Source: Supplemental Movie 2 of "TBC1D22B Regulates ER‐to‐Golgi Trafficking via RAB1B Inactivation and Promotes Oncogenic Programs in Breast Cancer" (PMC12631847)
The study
The authors ask what TBC1D22B, a GTPase-activating protein for RAB GTPases found at the Golgi, does in membrane trafficking in breast cancer cells.

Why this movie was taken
It is one of three live RUSH assays in BT549 human breast cancer cells: control, mCherry-TBC1D22B (this one), and a GAP-inactive mutant, mCherry-RQ. The cells were transiently co-transfected with mCherry-TBC1D22B and the RUSH construct Str-KDEL_SBP-EGFP-GPI. A streptavidin-KDEL hook holds the cargo reporter GFP-GPI in the ER; adding biotin (80 µM) frees it. Single panel, greyscale: only GFP-GPI fluorescence is shown; the mCherry signal and the Golgi are not marked here. Spinning-disk microscope, 60x objective. Time 0 is biotin addition. The printed clock runs from -00:03 to 01:20; the legend gives time in min, so it is read as hours:minutes, about one frame per min. No scale bar.

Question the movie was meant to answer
Where is the cargo reporter before and after biotin in a cell with extra TBC1D22B, and when does its distribution change, if at all?

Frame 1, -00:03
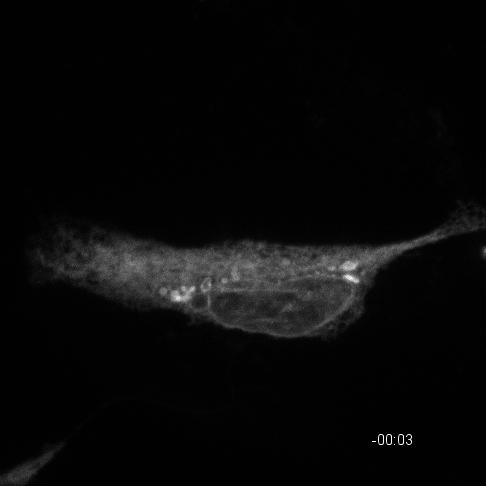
The cell is holding its secretory cargo in the ER, three minutes before biotin. GFP-GPI, a lipid-anchored protein normally bound for the plasma membrane, is tethered through its streptavidin-binding peptide to a streptavidin hook that the KDEL signal keeps in the ER. Biotin outcompetes the peptide, so the cargo is freed as a synchronous wave. In other cells, such cargo then enters COPII carriers at ER exit sites, passes through the Golgi and reaches the surface within tens of minutes. RAB GTPases help direct these steps, and a RabGAP switches its target RABs off by speeding GTP hydrolysis. The experiment therefore asks whether extra TBC1D22B alters the cargo's departure or progress.

For now retention looks largely effective: GFP-GPI fills a fine meshwork through the cytoplasm, open and net-like in the broad end and the thin process, and outlines the nuclear envelope, which is continuous with the ER. No distinct plasma-membrane rim is visible. Bright clumps and small ring-shaped compartments beside the nucleus already hold reporter, however. They could be leaked cargo in endosomes or lysosomes, aggregated or distorted ER, or some cargo in Golgi membranes; without a marker I can't tell. Since they predate biotin, they must not be counted later as released cargo.

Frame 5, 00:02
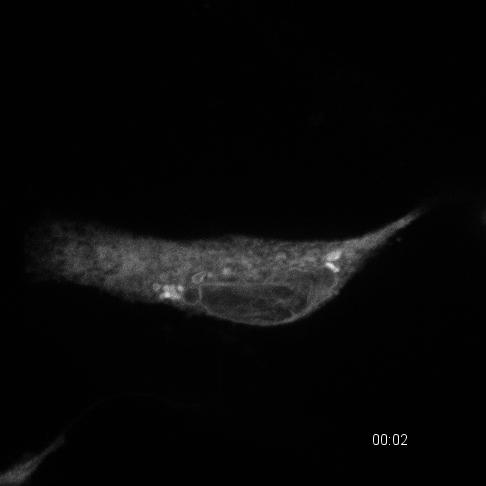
The cell still holds most of its cargo in the ER two minutes after biotin. GFP-GPI remains in the cytoplasmic meshwork and nuclear envelope, with no new juxtanuclear concentration and no surface rim. Biotin may already have freed cargo from the hook, but unhooking alone would not change this pattern: cargo must first be gathered at exit sites and carried out. So this is too early to suggest that TBC1D22B delays export. The bright clumps and rings are the pre-biotin ones, carried along with the cell.

What changes is cell shape. The ER-filled margin beside the nucleus has drawn in by time 0, and the nucleus and its neighbouring clumps shift toward the broad end. The thin process then shortens abruptly between 1 and 2 minutes, although a focus change may exaggerate this. Probably the cell is retracting its tail by actomyosin contraction and loss of adhesion. Because the drawing-in began before biotin could act, it is unlikely to reflect cargo release.

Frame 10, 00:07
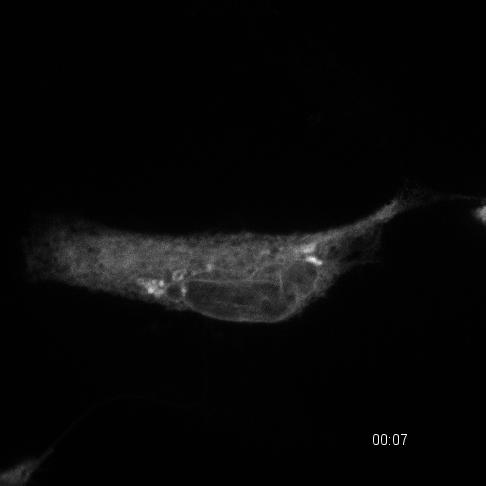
Seven minutes after biotin, the cell still keeps most of its GFP-GPI in the ER: the meshwork and nuclear envelope remain labelled, with no new Golgi-like concentration or surface rim. The bright clumps and rings are still the pre-biotin ones. In the study's control movie both main cells also still hold their cargo in the ER at 7 minutes, so this does not yet show a delay, and small amounts leaving would be hard to see.

The cell is meanwhile reshaping its narrow side. From about 5 minutes, faint, lacy ER becomes visible at the tip of the process and in a thin flap beside the nucleus, probably as the margin spreads and ER follows along microtubules. A fine strand also reappears beyond the tip, so the earlier shortening was probably not complete retraction; refocusing may contribute. The nucleus and clumps shift further toward the broad end, while an envelope-like line now sets off a rounded compartment, perhaps a nuclear lobe.

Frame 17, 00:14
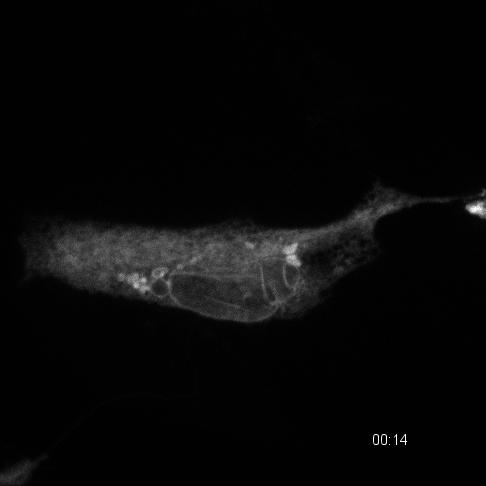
The cell still has most of its GFP-GPI in the ER 14 minutes after biotin. The meshwork and nuclear envelope stay labelled, with no clear new Golgi-like concentration and no surface rim. The two clumps at the narrow-side end of the nucleus draw together from about 10 minutes, but this looks like regrouping of pre-biotin structures rather than arriving cargo; a small contribution from newly exported cargo can't be excluded. In the study's control movie one cell has already filled its Golgi at 10 minutes, but its neighbour in the same field still holds its cargo in the ER at 14. Retention here is therefore still within the control range, and says nothing yet about TBC1D22B.

The narrow side keeps spreading: lacy ER extends through the widening flap, and the strand beyond the process tip thickens, arguing further against full tail retraction. Two envelope-like lines now cross the nucleus near that end, the second visible from about 8 minutes, supporting a lobed or folded nucleus, probably deformed as the cell changes shape, though focus may help reveal the folds.

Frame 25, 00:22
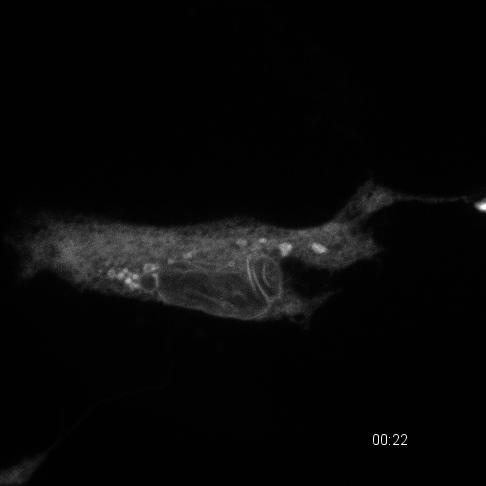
The cell still retains most of its GFP-GPI in the ER 22 minutes after biotin: the meshwork and nuclear envelope remain labelled, with no surface rim or Golgi-like build-up. This cell is now clearly behind the earlier of the two main control cells, but the later control cell also still holds its cargo in the ER at 22 minutes, so a delay is not yet shown. The two clumps that had drawn together part between about 17 and 18 minutes, one moving quickly toward the process, then staying there. They were therefore neighbouring compartments rather than a consolidating Golgi; motor transport or cytoplasmic flow could have separated them. A few small spots stand out nearby, but could be older compartments entering focus.

The lacy ER in the flap clears beside the nucleus from about 15 minutes, leaving a gap between a denser lobe near the process and a small pointed one. The earlier spreading has thus partly reversed, probably through contraction of the margin or ER withdrawal; without a membrane marker I can't tell which. The nuclear fold lines move closer together as the nucleus shifts toward the broad end, suggesting continued deformation.

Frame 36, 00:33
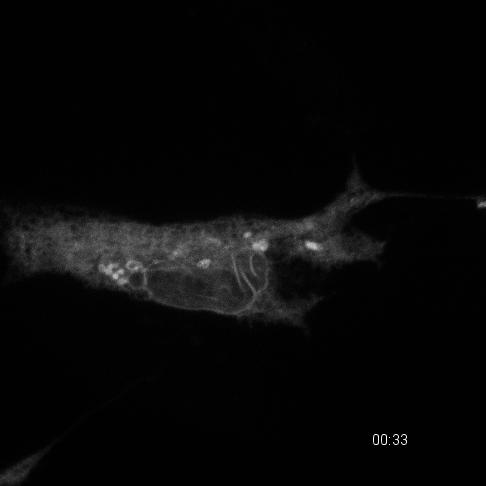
The cell still keeps most of its GFP-GPI in the ER 33 minutes after biotin. The meshwork, increasingly net-like at the broad end, and the nuclear envelope remain labelled, with no Golgi-like build-up or surface rim. By this time both main control cells (at about 10 and 27 minutes) and the cell with the GAP-inactive mutant (at about 24 minutes) have filled a Golgi-like mass, so export here is now late by comparison. The two control cells already differ by about 17 minutes, however, so one late cell is weak evidence that TBC1D22B is the cause.

One small compartment at the nuclear edge does brighten between about 24 and 26 minutes and stays bright, looking ring-like at the end. It was already faintly visible at 22 minutes, so it could be gaining a little cargo or an older compartment moving into focus.

The nucleus and its adjoining clump keep moving toward the broad end while the process clump lags, and the ER-poor gap extends between them. The process narrows and its tip draws out into a spike, probably under tension at remaining adhesions. The nuclear fold lines spread apart again, reversing their earlier approach.

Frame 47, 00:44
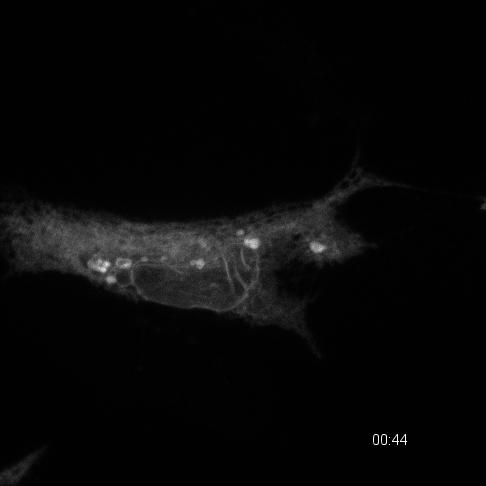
The cell still holds most of its GFP-GPI in the ER 44 minutes after biotin: the meshwork and nuclear envelope stay labelled, with no Golgi-like build-up or surface rim. Slow or blocked export in this cell is better supported, now well past the control and GAP-inactive cells, though poor unhooking or damaged ER could also explain it, and attribution to TBC1D22B needs many more cells. The small compartment at the nuclear edge shows no sustained further brightening, so it gives little sign of continuing cargo arrival. The rings and clumps at the nucleus's broad-end side pack closer by 44 minutes, probably regrouping or fusing older compartments.

The narrow side spreads again. Its pointed lobe lengthens into a spike from about 40 minutes, and by 42 to 44 minutes faint, lacy ER partly refills the gap beside the nucleus and the notch below the process, probably following an advancing margin, though focus may contribute. The ER remains mobile while its cargo stays put. The nucleus keeps moving toward the broad end, away from the process clump, with its fold lines persisting.

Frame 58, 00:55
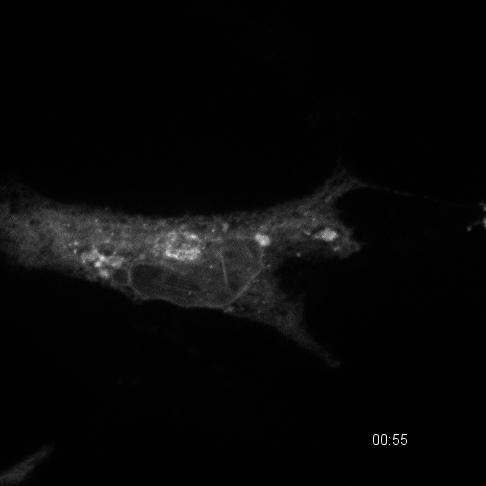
The cell has now begun exporting its cargo. GFP-GPI remains in the meshwork and nuclear envelope until 51 minutes. From 52 to 53 minutes a patch beside the nucleus brightens, and by 55 it is a compact tangle of bright ribbons and spots, very probably the Golgi filling, though no marker confirms it. Small puncta appear through the cytoplasm over the same minutes, probably ER exit sites and ER-to-Golgi carriers. The meshwork itself has hardly dimmed yet, so only a small share of the cargo has left. No surface rim is visible.

Export was therefore delayed, not blocked, which also argues against irreversibly damaged ER. The sudden start is not peculiar to this cell: in the control and GAP-inactive movies the Golgi also appears within a minute or two after a quiet period. What differs is the wait, about 52 minutes here against about 10 and 27 in two control cells and 24 in the GAP-inactive cell. Cargo exit may have been held back, or biotin may have unhooked the cargo late; single cells cannot separate these or pin the wait on TBC1D22B.

One nuclear fold line disappears at about 49 minutes, before export, and another fades by 55, so this reflects nuclear movement or focus rather than draining ER. The lower spike keeps lengthening.

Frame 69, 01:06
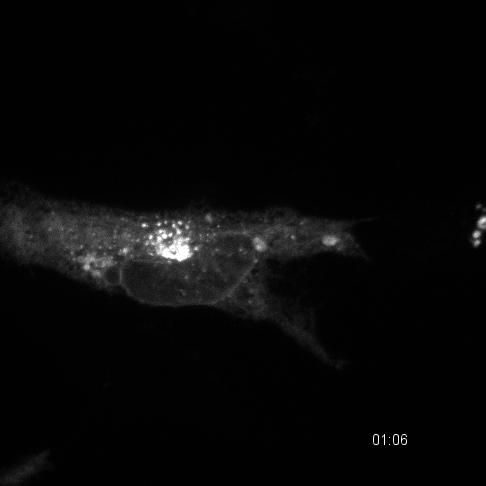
The cell keeps moving GFP-GPI from the ER into the presumed Golgi, faster than it sends it onward. The juxtanuclear tangle brightens steadily, and by 62 to 66 minutes it is a dense mass beside the nucleus, while the meshwork begins to dim but stays labelled. In the control movie the meshwork loses well over a third of its signal in the first 18 minutes or so after the Golgi appears; here it has lost only about a tenth by 66 minutes, so the ER seems to be draining slowly. No even surface label is visible, so bulk delivery to the plasma membrane is not evident.

From about 58 minutes, rounded bright spots collect around the mass, mainly on its side away from the nucleus, and become more prominent. They could be separated or swollen Golgi elements, incoming intermediates or post-Golgi carriers; without markers or a clear direction of travel I can't tell. The pre-biotin clumps do not gain reporter as the Golgi does; two of the three main ones dim by about a fifth, so they are not filling with this wave and may be losing cargo along with the ER.

The strand reaching toward the neighbouring cell shortens from about 57 minutes and the process's upper spike draws in, probably as adhesions there give way. The remaining nuclear fold line fades, returns around 60 minutes and is gone by about 63, as expected of nuclear movement or focus.

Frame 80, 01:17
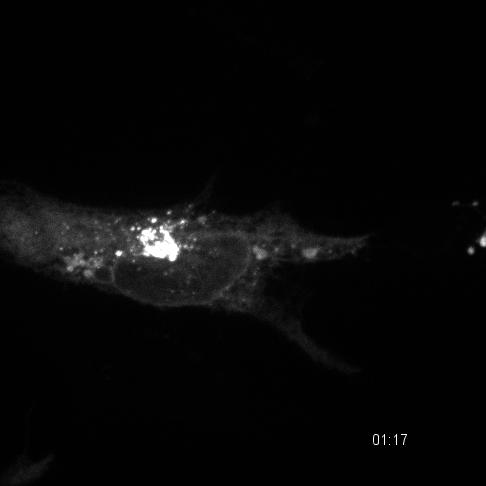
The cell is still concentrating GFP-GPI in the presumed Golgi and may have begun sending some onward. The juxtanuclear mass becomes brighter and more solid while the meshwork dims, so ER-to-Golgi transfer continues. The older clumps dim about as much as the ER, by a quarter to a third since export began. Neither dimmed over the half hour before export, so bleaching is an unlikely cause, though focus could add. The simplest reading is that the clumps are connected to the ER and lose cargo with it.

Puncta already lay between the Golgi and the nearest cell margin; from about 70 minutes some sit at or just beyond the main cell outline. By 75 to 77 minutes, elongated elements reach that way and a faint, thin protrusion extends from a margin that had been spreading slightly. The puncta are probably post-Golgi carriers, although endosomes, ER exit sites or scattered Golgi elements remain possible. The protrusion's faint label does not show surface delivery: this cell's thin spikes and strand were labelled before any export, when the cargo was in the ER. Without even labelling of the whole cell surface, arrival there is not evident.

The process clump moves back toward the nucleus, and the lower spike keeps lengthening and thinning.

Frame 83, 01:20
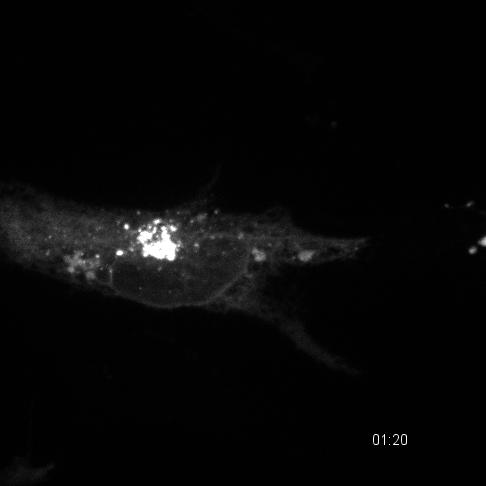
By the end of the movie the cell still holds most of its exported GFP-GPI in the presumed Golgi, with no clear surface delivery. The juxtanuclear mass stays compact and about the same size, but its core is too bright to show whether cargo is still accumulating. Around it, spots change position and shape from minute to minute, while one beside the nuclear edge stays put. The mobile ones are probably carriers or Golgi fragments, but at one frame per minute I can't follow them to fusion at the surface.

The faint protrusion persists in every frame, but could contain ER, so it does not settle whether reporter has reached the membrane. The meshwork and nuclear envelope keep much of their label, so ER emptying is incomplete at 80 minutes. In the control movie the cell surface becomes evenly labelled roughly 25 to 30 minutes after Golgi filling; this cell is only 28 minutes past that point, so the missing surface label may largely reflect the late start.

Overall, this cell kept its cargo in the ER for about 52 minutes, then filled the Golgi over 10 to 15 minutes. The two main control cells filled theirs at about 10 and 27 minutes and the GAP-inactive cell at about 24, so the order fits an ER-exit delay that depends on GAP activity, but single, variable cells cannot establish it.

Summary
The RUSH hook holds GFP-GPI in the ER until biotin displaces it; the cargo can then leave through ER exit sites, enter the Golgi and travel toward the surface. Before biotin, the cell holds reporter mainly in the ER meshwork and nuclear envelope, plus some unidentified clumps and rings. After biotin, it keeps this pattern for about 51 minutes while its margin spreads and retracts, its ER rearranges and its nucleus moves toward the broad end. Between 52 and 55 minutes the cell begins export: puncta appear, and a juxtanuclear tangle, very probably the Golgi, fills. Over the next 10 to 15 minutes this becomes a dense mass surrounded by bright spots, while the ER and the older clumps slowly dim. Puncta sit at the margin from about 70 minutes and hint at onward traffic. At 80 minutes most exported cargo remains in the presumed Golgi, much is still in the ER, and no even surface label is visible.

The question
The movie answers the question of location and timing fairly clearly for this cell. GFP-GPI is mainly in the ER before biotin (-00:03) and remains there at 00:14, 00:33 and 00:44. Its distribution changes between 00:52 and 00:55, and it is concentrated beside the nucleus at 01:06 and 01:20. Calling that structure the Golgi rests on its position and shape, and surface arrival is not shown. In the companion movies, two control cells fill their Golgi at about 10 and 27 minutes and the GAP-inactive (RQ) cell at about 24, so this cell is the latest. That order fits TBC1D22B slowing ER exit through its GAP activity. But there is one cell each for TBC1D22B and RQ, and two control cells in one field differ by about 17 minutes, so the movies suggest this cause without establishing it.

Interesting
1. The cell starts export abruptly after a long wait, but so do the later control cell and the RQ cell, so the switch-like start belongs to the assay or to ER exit generally; only the length of the wait stands out. A restraint on ER exit could have lifted, or biotin could have unhooked cargo late, perhaps because cells differ in hook level. Imaging many cells with an ER exit-site marker, a streptavidin label and several biotin doses would help separate these.

2. The older clumps and rings do not fill with the Golgi; the main clumps dim by about a quarter to a third after export begins, as the ER does. Bar-like bright structures in one control cell likewise fade with its ER. They are probably connected to the ER and lose cargo with it, with moderate confidence, as focus could contribute. An ER marker, LAMP1 and photobleaching of a clump to test exchange with the ER would decide.

3. The nucleus shows envelope-like fold lines from the early shape changes until about 55 minutes. One disappears at 49 minutes, before export starts, and they are largely gone by 63, so cargo leaving the envelope does not explain their loss. Mechanical deformation that later relaxed is plausible; focus could mimic it, and a control nucleus is also lobed, so my confidence is low. Z-stacks with a lamin marker, with and without myosin inhibition, would test this.

